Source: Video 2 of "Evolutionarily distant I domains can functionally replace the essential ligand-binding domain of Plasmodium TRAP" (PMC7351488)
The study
TRAP is a sporozoite surface protein that links ligands outside the parasite to its internal actin-myosin motor. The authors delete, mutate or swap TRAP's ligand-binding I domain and test sporozoite motility, entry into mosquito salivary glands and infection of mice.

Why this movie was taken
It is part of the in vitro gliding assays comparing I domain lines. Sporozoites were collected from the hemolymph of infected Anopheles stephensi mosquitoes, activated with bovine serum albumin, spun onto a glass-bottom well and filmed by widefield fluorescence with a 10x objective. Left panel, white background with dark signal: TRAP-I, the control carrying P. berghei TRAP's own I domain in a codon-modified gene. Right panel, black background with bright signal: αX-I, in which the I domain is replaced by that of human integrin αX. In both, the signal is mCherry expressed by the sporozoites. One frame every 3 s for 3 min; no clock or scale bar. The file repeats frames (261 frames, about 61 distinct).

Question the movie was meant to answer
How do hemolymph sporozoites of each line behave on the glass over three minutes?

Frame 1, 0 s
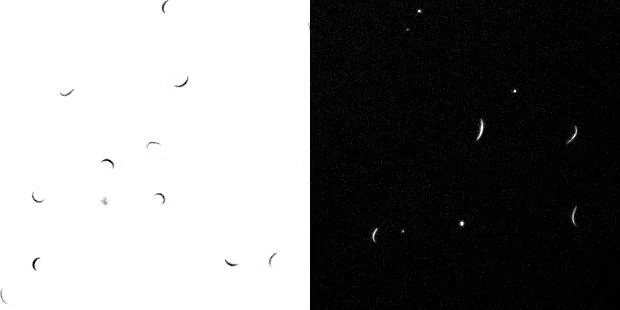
Each crescent is a single sporozoite, the *Plasmodium* stage that leaves oocysts on the mosquito midgut, drifts in the hemolymph and must enter the salivary glands before it can be injected into a mammal. It has no cilia or pseudopods. From other work, it glides by secreting adhesins such as TRAP at its front end; their outer domains grip the substrate while their cytoplasmic tails couple to actin filaments that myosin, anchored beneath the plasma membrane, drives rearward. Adhesions must form and also let go, and because the cell is curved, steady gliding on glass traces circles.

The I domain is TRAP's integrin-like ligand-binding head. The test is whether human integrin αX's I domain, from an unrelated receptor with different ligands, can supply enough grip for this motor.

About eleven TRAP-I and four αX-I sporozoites lie on or near the glass, all keeping the bent, slender shape that the microtubules under the membrane are thought to maintain, so the swap has not visibly disrupted cell form. Cytoplasmic mCherry reports the cell body, not TRAP. The small round spots in the αX-I field are probably debris or rounded-up parasites. One frame cannot separate gliding from passive attachment, and the unequal counts may only reflect the chosen fields.

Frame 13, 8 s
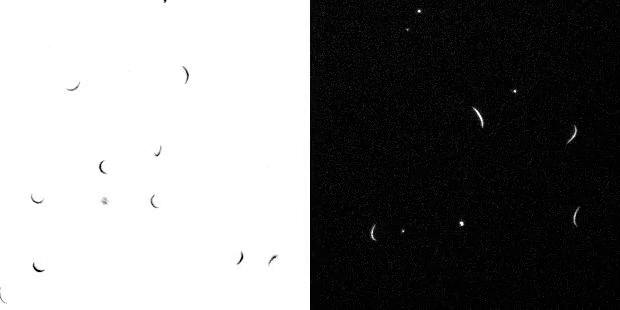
At least five TRAP-I sporozoites are gliding productively: each advances along its own curved outline and turns counterclockwise, the fastest covering over a third of a circle in 8 s. Such ordered turning argues against drift, and the shared handedness fits the known polarity of the sporozoite's cytoskeleton. Front adhesions are probably forming, being pulled rearward by the motor and releasing in step.

Other TRAP-I cells are not gliding. Two or three flip or change apparent length around nearly the same place, probably held at one end or only loosely attached while the rest swings, and one at the left barely moves. Attachment alone is therefore not enough for gliding.

One αX-I sporozoite also advances along a counterclockwise arc, through a smaller angle, so the integrin domain may supply usable traction. The other three barely shift; with four cells and 8 s, this cannot yet rank the lines.

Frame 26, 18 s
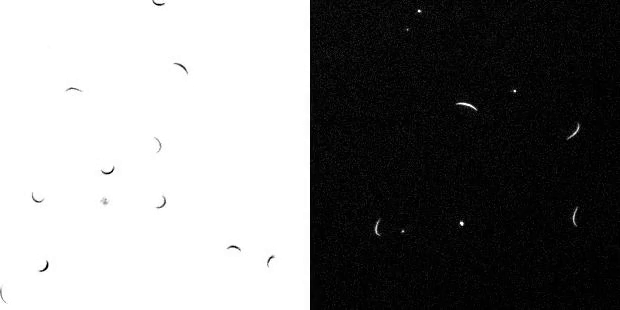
Five TRAP-I sporozoites keep gliding counterclockwise, most turning by a quarter circle or more in 10 s around nearly fixed centres. Persistent circling means adhesion, rearward pulling and release must keep cycling; attachments that failed to let go would stall the cell.

The moving αX-I sporozoite also advances steadily along its arc, covering about three-quarters of its body length without pausing. It turns less partly because its body is straighter and its circle wider, so my earlier angle comparison should not be read as slower travel. The integrin domain probably provides working traction here, although other adhesins might contribute. The lower-left αX-I cell shifts about a third of its length but scarcely turns, so creeping, loose attachment and drift just above the glass all remain possible. The other two stay nearly in place.

One TRAP-I cell reverses its bend, looking straight midway. A rigid crescent probably rolled over on its attachment, without productive gliding.

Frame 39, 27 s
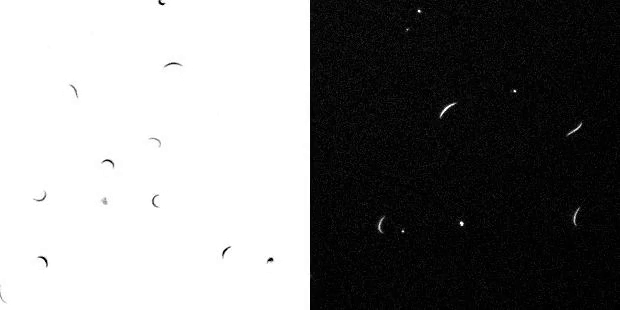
TRAP-I sporozoites are still sorted into gliders and non-gliders, and the differences among the gliders are now clear. Five keep circling counterclockwise in 9 s: the two tight circlers turn by nearly 0.6 and 0.4 of a circle, and the others by about a tenth to a fifth. Curvature sets part of that spread, but the lower-left cell circles as tightly as those two and still turns half as far, so adhesion turnover or motor output probably differs between cells too. The left-edge TRAP-I cell, motionless until 24 s, turns about 60° counterclockwise along its curve in the last 3 s and may be starting to glide.

Other non-gliders show partial attachment. One TRAP-I cell near the right side shrinks from a crescent to a compact, dark spot without travelling, probably because it has tipped up on one anchored end and is seen nearly end-on. The upper-left one swings clockwise about its position, against the gliders' direction.

The leading αX-I sporozoite advances almost a body length and turns about 60° counterclockwise without stopping, further supporting active traction. The upper-right αX-I cell keeps one end nearly fixed while the other swings and its bend flattens, favouring loose attachment over creeping. The lower-left one again shifts about a third of its length in the same direction without following its curve, which makes drift likelier. The lower-right one hardly moves.

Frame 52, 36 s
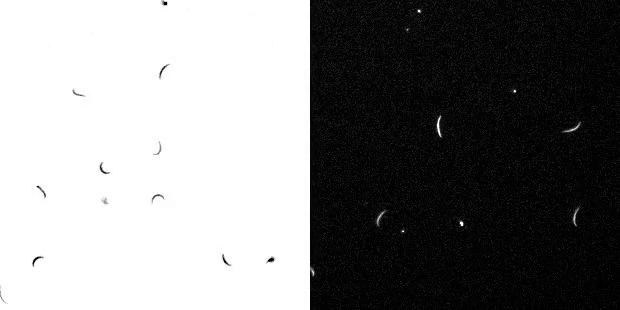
TRAP-I gliders keep cycling at unequal rates: the fastest sporozoite, the right one of the two tight circlers in the centre, makes about 0.8 of a counterclockwise turn in 9 s around one spot. Its neighbour makes about 0.4, and three others make roughly a sixth to a quarter. Adhesion turnover is evidently fast enough in the fastest cell to complete a circle without stalling.

The left-edge TRAP-I sporozoite continues its counterclockwise turn by about 80° in 3 s, almost around its own circle's centre, so for some 6 s it probably glided. It then looks straight with one intense end and stops: that end has probably tipped off the glass, or the crescent has rolled onto its edge. The cell above the circlers rotates about 75° clockwise, undoing the counterclockwise turn it made in the previous 9 s, so it moves back and forth over one place. The upper-left cell reverses its bend, as if rolling over.

The leading αX-I sporozoite again advances almost a body length along its wide arc, so its traction is persistent. The lower-left one shifts about 0.4 of its length, again the same way, and the others pivot slightly or stay still. A fifth αX-I cell begins to enter at the left edge; it may be gliding or drifting.

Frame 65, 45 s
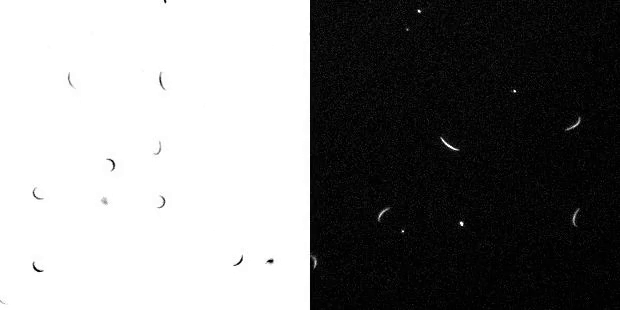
TRAP-I gliders keep their adhesion cycle running: the two tight circlers near the middle make about two-thirds and just under half a counterclockwise turn in 9 s, while three others turn by roughly an eighth to just over a quarter.

Non-productive TRAP-I cells still move without progress. The left-edge cell regains its crescent, then reverses its bend in place, which favours rolling over its attachment. Another briefly shortens, with one intense end, then recovers, probably tipping off the glass and settling back. The upper-left cell shifts slightly one way along its curve, then clockwise; this could be back-and-forth "patch gliding" over one adhesion, described in other sporozoite work [PMC8557484], or passive swinging.

The leading αX-I sporozoite advances almost a body length again, turning about 50° counterclockwise. In body lengths, its pace falls within the TRAP-I gliders' range, suggesting its motor can transmit useful force. The incoming fifth αX-I cell moves about half a body length inward, and its turning does not clearly follow its curve. The lower-left cell shifts by about a fifth of its length and the upper-right one by less, both roughly the same way as the newcomer. A shared direction favours drift in the medium over gliding. The lower-right cell stays put.

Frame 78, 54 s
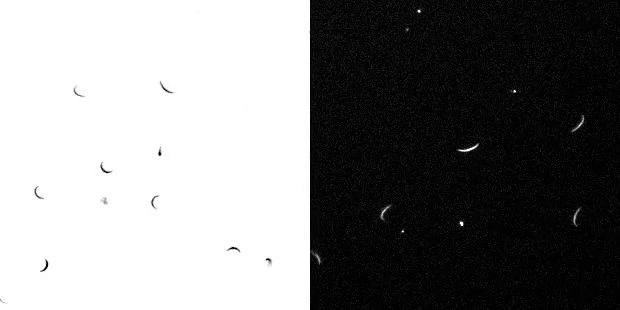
TRAP-I gliders keep their traction cycle running, but individual speeds change. The central sporozoite, previously the fastest, makes roughly half a counterclockwise turn in 9 s, about level with its tight-circling neighbour. Curvature looks unchanged, so this slowing probably reflects slower adhesion release or weaker motor drive. Two others turn by about a third, while a broader-arc glider advances through a smaller angle.

One TRAP-I sporozoite above the circlers collapses from a crescent to a short, dark shape within 3 s and stays that way, so it has probably tipped up on one anchored end. The upper-left cell jumps over half a body length, then rocks in place. Adhesion that slips and catches again, or back-and-forth patch gliding, could explain this.

The leading αX-I sporozoite again covers almost a body length, turning about 50–55° without stalling. Another αX-I cell pivots near its upper end, and two barely move. The edge cell creeps inward and rotates counterclockwise, making weak gliding somewhat more plausible, though drift remains possible.

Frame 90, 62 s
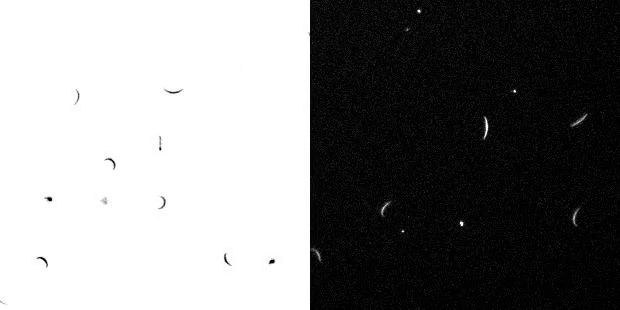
TRAP-I gliders keep forming and releasing adhesions quickly enough to circle. The two tight circlers near the middle each make about half a counterclockwise turn in 9 s, so the central cell holds its reduced pace rather than stalling. The lower-right glider turns by about a third, while the lower-left and upper-right cells cover smaller angles.

Where TRAP-I cells fail, the hold on the glass seems partial. The left-edge sporozoite straightens, then collapses to a compact spot, probably tipping up, whereas the cell above the circlers re-lengthens into a line, as if settling back down. The upper-left cell reverses its bend, passing through a straighter shape, which favours rolling or swinging over patch gliding here.

The leading αX-I sporozoite speeds up: it travels about 1.3 body lengths and turns about 70°, roughly a third farther than in the previous 9 s. The turn per body length is unchanged, so it follows the same kind of arc faster, probably through quicker adhesion release or stronger motor drive. A second αX-I cell tilts clockwise and flattens while shifting slightly. The edge cell barely advances, weakening my suggestion of gliding there.

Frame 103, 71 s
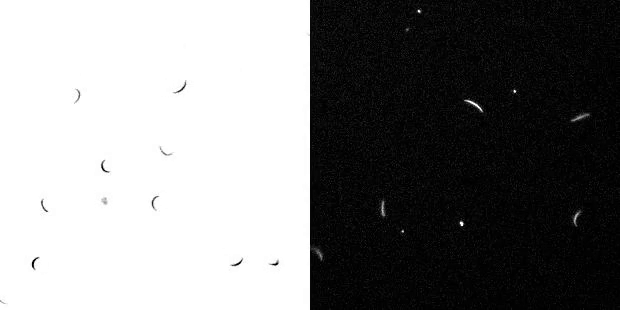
TRAP-I sporozoites that had only a partial hold are settling back onto the glass, which shows that failed attachment is reversible. The left-edge cell unfolds from a compact spot into a crescent within one 3 s step, too fast for growth, so it has probably tipped back down. The cell above the circlers shortens, then regains its bend and turns counterclockwise as it shifts. It may be starting to glide, though one such turn could also be swinging. The lower-right compact cell lengthens only slightly.

The established TRAP-I gliders do not stall: the two tight circlers make roughly 0.4 and half a turn, two others about a quarter to a third, and the upper-right cell less.

The leading αX-I sporozoite travels about 1.2 body lengths and turns nearly 60° counterclockwise, so its traction persists. Two other αX-I cells tilt in opposite directions and look straighter without advancing along their curves, which fits loose attachment or floating. The lower-right cell and the edge cell hardly move, further weakening the idea that the edge cell glides.

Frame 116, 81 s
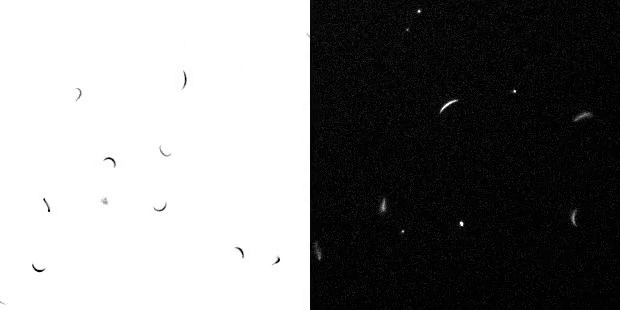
The clearest change is in TRAP-I traction: the left of the two tight circlers speeds up to about 0.6 of a counterclockwise turn, while its neighbour slows to about a third. Their earlier slower pace was therefore not a shared run-down, and adhesion turnover or motor output probably fluctuates independently in each cell. Three others turn by roughly 45–95° without stalling.

The TRAP-I cell above the circlers stays put, so its earlier turn was probably swinging, not the start of gliding. The left-edge cell straightens again with one intense end; repeated tipping and settling suggests it is held at only one site.

The leading αX-I sporozoite advances slightly over one body length and turns about 65°, still without a pause. The other αX-I cells only tilt, regain their bend or, in the lower-left one, foreshorten. Three of them are also fainter and blurrier than the glider, perhaps because they hover or wobble above the glass, although lower mCherry could explain the faintness. Usable traction remains confined to one of five αX-I cells.

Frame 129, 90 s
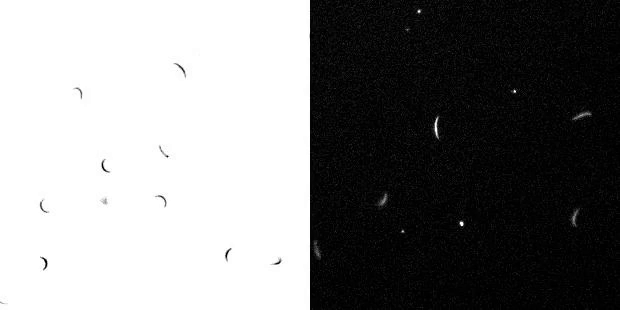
TRAP-I gliders converge on a similar pace. The left tight circler, last the fastest, drops from about 0.6 to 0.4 of a counterclockwise turn in 9 s, while its neighbour and the two lower cells each turn by about a third. This supports adhesion turnover or motor output fluctuating within each cell rather than setting a fixed speed. The broader-arc upper-right cell advances over half a body length.

Loosely held TRAP-I cells keep exchanging postures. The left-edge cell stays straight until about 87 s, then regains its crescent, as the cell above the circlers straightens with one intense end. The upper-left cell swings counterclockwise early, then stops.

The leading αX-I sporozoite covers slightly over one body length and turns roughly 55° without stalling. Relative to body length, it at least matches the tight TRAP-I circlers, so its traction is not obviously weaker. The lower-left αX-I cell regains a slight bend as it drifts about a third of its length in its usual direction, and the others barely change. The lines may therefore differ more in how often cells attach and start gliding, but five αX-I cells cannot establish that.

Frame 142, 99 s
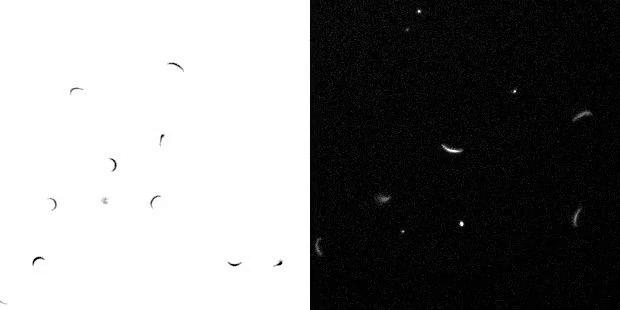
A TRAP-I sporozoite that had been only partly held now seems to have joined the gliders. The left-edge cell, which kept tipping and settling after its short turn at 24–30 s, holds its crescent throughout and makes about half a counterclockwise turn in 9 s around a nearly fixed centre. Its adhesions have probably spread along the body enough for the motor to pull. My single-site explanation may therefore describe a passing state, though more turns are needed to exclude swinging.

The left tight circler recovers to half a turn, while its neighbour and the two lower gliders make just over a quarter. The upper-left cell turns counterclockwise until 96 s, then stops. The cell above the circlers shifts, flattens into a crescent and shortens again, probably tipping up.

The leading αX-I sporozoite covers about 1.3 body lengths and turns about 75°, nearly half of it in the last 3 s, when it also moves fastest. The lower-left αX-I cell blurs and broadens at one end, which is probably tilted up out of focus; the others do not travel.

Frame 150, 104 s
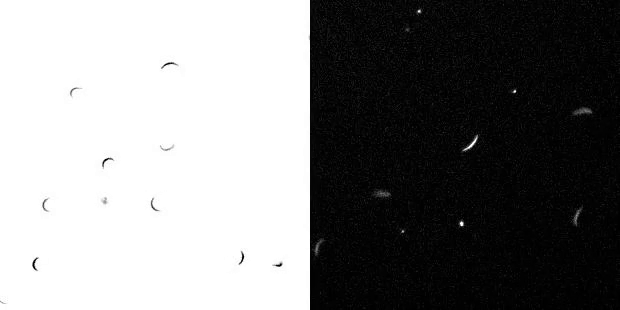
The left-edge TRAP-I sporozoite is now a convincing glider: it makes nearly another half turn counterclockwise in about 6 s, again around a nearly fixed centre. Two successive half turns fit adhesion cycling better than swinging, so a loosely held cell can recover traction. The cell above the circlers may be following. It opens from a short shape with one intense end into a full crescent and turns roughly 90° counterclockwise, although settling and swinging could still explain this.

The established TRAP-I gliders continue without stalling; the left tight circler turns by about a third, the lower-right cell by a quarter, and the others less.

The leading αX-I sporozoite keeps up its recent pace: it travels nearly one body length and turns about 60° in 6 s, against 1.3 lengths in the 9 s before. Its motor and adhesion turnover are therefore well matched at this speed. The lower-left αX-I cell stays blurred and drifts about a quarter of its length, and the upper-right one tilts as it shifts the same way. The edge cell tilts clockwise without advancing, which further favours passive motion.

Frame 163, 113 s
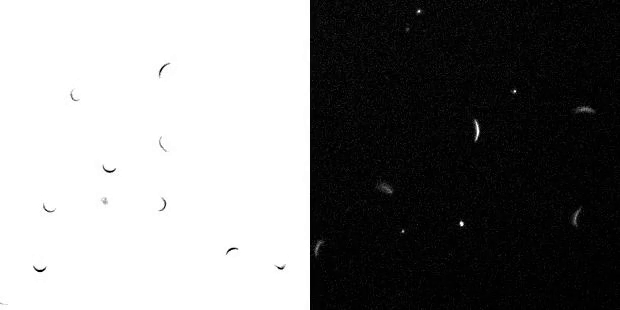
The leading αX-I sporozoite hesitates for the first time. It creeps forward only about a quarter of a body length until 111 s, then advances over 0.4 of a length and turns about 30° in the next step. Its shape hardly changes, so an adhesion probably held too long and then let go; a brief drop in motor force would look similar. The TRAP-I gliders keep moving through those seconds, though their pace varies too: the left tight circler makes half of its third of a turn at the end.

Its neighbour turns by about 0.4, the lower pair by a quarter to a third. The left-edge cell slows to about a sixth of a turn but keeps its counterclockwise direction, so gliding remains likely. The upper-left cell also turns about 80° before stopping.

The TRAP-I cell above the circlers turns slightly counterclockwise, then abruptly faces another way, so swinging or rolling now seems likelier than the gliding I suggested. The lower-left αX-I cell tilts, stays blurred and drifts another third of its length the same way as before, so it is probably floating just above the glass; the others do not glide.

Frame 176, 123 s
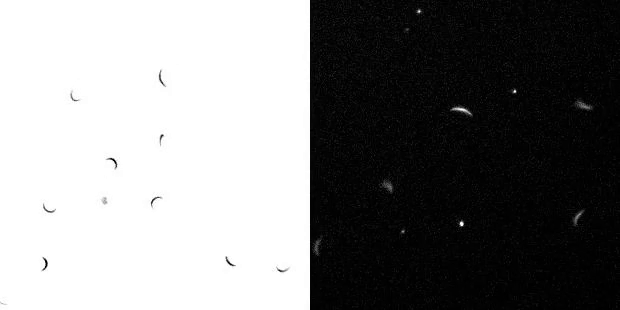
The leading αX-I sporozoite recovers from its hesitation: it covers about 1.2 body lengths and turns roughly 75° counterclockwise. It moves fastest in the first 3 s, then falls to about half that speed. The earlier stall was therefore temporary, but adhesion release or motor force is still uneven.

The left-edge TRAP-I sporozoite does the opposite. After its recent half turns it holds the same crescent in nearly the same place throughout. It stays flat on the glass, so its adhesions are probably failing to release or the motor is not pulling. In other work, sporozoites that pull harder on the substrate move more slowly, so strong adhesion can itself impede gliding [PMC12884444]. Gliding and attachment thus look like states a cell can enter and leave, even with TRAP's own I domain.

The two tight TRAP-I circlers each turn by about 0.4, the lower pair by roughly a quarter or slightly more, and the upper-right cell by less. The cell above the circlers shortens again with one intense end, further favouring tipping, while the compact lower-right cell spreads into a crescent as if settling back down. The other αX-I cells only tilt, blur or drift slightly.

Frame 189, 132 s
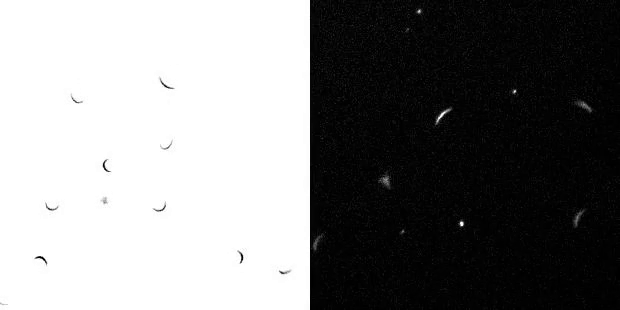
The TRAP-I gliders diverge in pace again, which further suggests that each cell sets its own adhesion turnover or motor output from moment to moment. The lower-right sporozoite quickens to about 0.4 of a counterclockwise turn, level with the two tight circlers, while the lower-left one slows to roughly a fifth without stopping. The upper-right cell advances more slowly along its broader arc.

The left-edge TRAP-I sporozoite remains largely stalled: it shifts slightly, then holds, so gliding has not clearly resumed. The cell above the circlers foreshortens, opens into a crescent, then turns more than 100° in the last step. It has probably settled onto the glass, but its earlier reversals make swinging as likely as gliding. The lower-right non-glider stays a shallow crescent; one end intensifies briefly at 129 s, so that end may have lifted for a moment.

The leading αX-I sporozoite hesitates again, creeping only about a fifth of a body length by 126 s, then recovers to cover nearly one length in all and turn about 60° counterclockwise. Adhesion release or motor drive is evidently uneven, but its traction does not fail. The lower-left αX-I cell stays blurred, changes outline and drifts further, probably floating off the glass; the others tilt at most.

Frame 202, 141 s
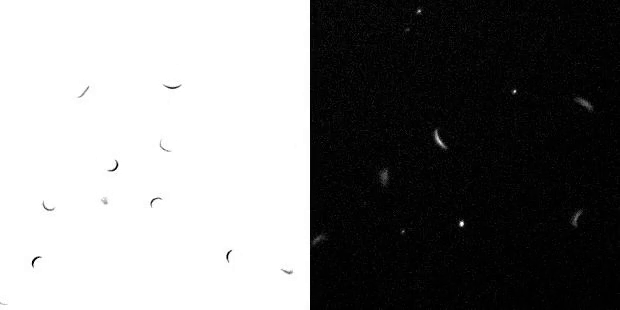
The TRAP-I gliders keep their adhesion cycle running, and the ranking shifts again. The right tight circler makes about half a counterclockwise turn, the lower-right sporozoite just over 0.4, and the left circler just over a third, almost half of it in the first 3 s. The lower-left cell stays slow at roughly a fifth, so its motor or adhesion turnover remains weaker without stalling.

The TRAP-I cell above the circlers turns about 70° clockwise around the same spot, undoing over half of its last turn. That reversal makes passive swinging likelier than gliding. The left-edge cell also rotates slightly clockwise, so its gliding has not resumed. The upper-left crescent tilts and then straightens in the last step, probably rolling onto its edge.

The leading αX-I sporozoite covers about 1.2 body lengths and turns roughly 75° counterclockwise, slowly at first and then faster, so its traction fluctuates but persists. The αX-I edge cell tilts clockwise without gliding along its curve. The lower-left one stays blurred and drifts about a quarter of its length, probably still floating.

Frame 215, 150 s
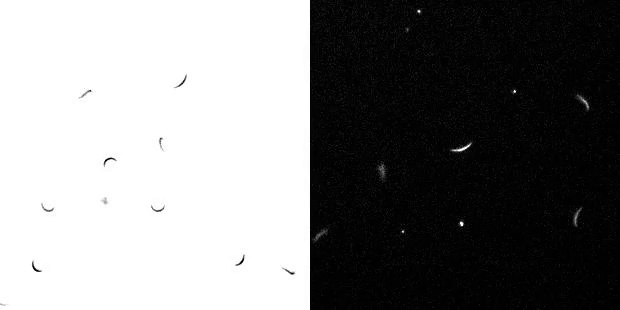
The gliding sporozoites of both lines keep adhesion, pulling and release running. The leading αX-I cell covers slightly over one body length at a fairly even pace and turns about 80° counterclockwise, so the integrin domain still supports traction. Among TRAP-I cells, the left tight circler, the lower-right glider and the right circler each make about 0.4 of a turn, the left one fastest at first. The lower-left cell stays slow, at just over a fifth, and the upper-right cell turns about 50° but slows to half speed in the last 3 s.

The left-edge TRAP-I cell rotates only slightly, so it remains largely stalled. The cell above the circlers narrows with one intense end, probably tipping up again.

The αX-I glider and the round spots were also slightly soft, and in the last frame they sharpen together, so focus explains part of the blur I attributed to lifting. The lower-left cell stays hazier than the glider even then, so it is probably above the glass. It drifts about a third of its length and the edge cell about a quarter, in the same direction; neither follows its own curve, so no αX-I cell other than the leader glides.

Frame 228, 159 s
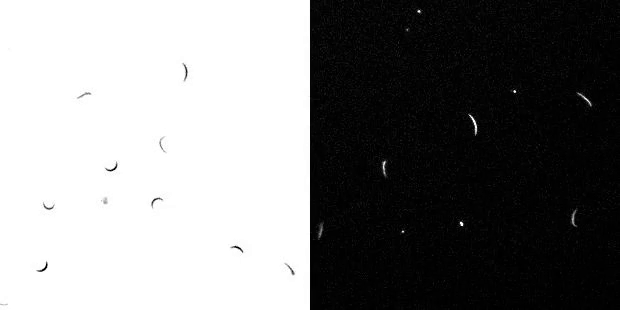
The αX-I glider still keeps its traction while the TRAP-I cells trade pace again. It covers about 1.3 body lengths without stalling and turns nearly 90° counterclockwise, mainly because it travels farther.

Among TRAP-I cells, the right tight circler overtakes with 0.6 of a turn, and the left one makes about half at an even pace. The lower-left glider rises slightly, from just over a fifth to a quarter, so its slow spell was not a progressive failure of adhesion release or motor force. The lower-right cell slows to under a third. The upper-right one moves steadily at first and slows in the last 3 s without stopping.

Flat contact still does not guarantee gliding: the TRAP-I cell above the circlers opens into a crescent by 153 s, then stays put, and the left-edge cell barely rotates.

The lower-left αX-I cell looks slender and sharp again by 153 s. The other αX-I cells sharpen in the same 3 s step and the fainter spots also tighten, so this mainly reflects focus and does not show that it settled. It keeps drifting slowly in its usual direction, as does the edge cell while it pivots.

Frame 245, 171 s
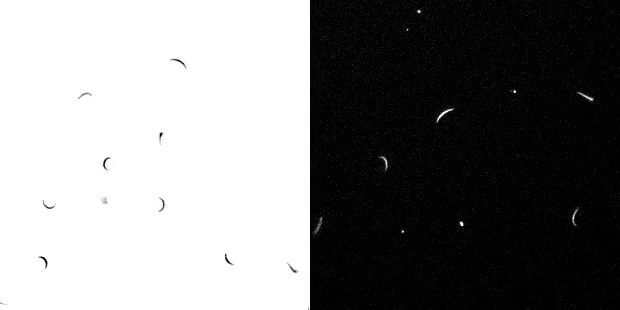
The lower-left αX-I sporozoite rolls over: its crescent straightens by 163–165 s and then bends the opposite way by 169 s, while it drifts about a quarter of its length in its usual direction. A rigid cell that turns over as it drifts is probably tumbling just above the glass, not held along its length. The upper-right αX-I cell also tilts and looks straight and the edge cell pivots, both creeping the same way, while the lower-right one does not travel.

The leading αX-I cell covers over one and a half body lengths and turns about 110° counterclockwise in 12 s, slowing briefly around 165–169 s and then recovering, so traction persists.

The two tight TRAP-I circlers each make about two-thirds of a turn, the lower-right glider about 0.4 and the lower-left just over a fifth. The upper-right cell advances steadily. The cell above the circlers probably tips up again, shortening with one intense end, and the left-edge cell stays stalled.

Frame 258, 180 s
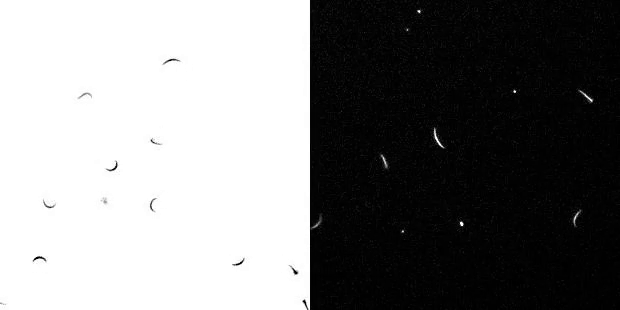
The movie ends with both lines still moving: a human integrin domain in TRAP is compatible with three minutes of nearly continuous circular gliding. The leading αX-I sporozoite covers slightly over one body length and turns nearly 80° counterclockwise at an even pace. Only one of five αX-I cells clearly glided, against five sustained TRAP-I gliders and one brief one, too few to compare frequencies.

The right tight TRAP-I circler makes half a turn, fastest in the first 3 s, and the left about 0.4; the lower-right glider makes just under a quarter, and the lower-left and upper-right cells less.

The αX-I cell that rolled over loses its new bend by 180 s without travelling along its body, so it is probably still loose above the glass. The TRAP-I cell above the circlers stays foreshortened, then abruptly opens into a faint crescent, probably tipping back down; the left-edge cell remains stalled. Another TRAP-I cell enters at the lower-right corner, too briefly to tell gliding from drift.

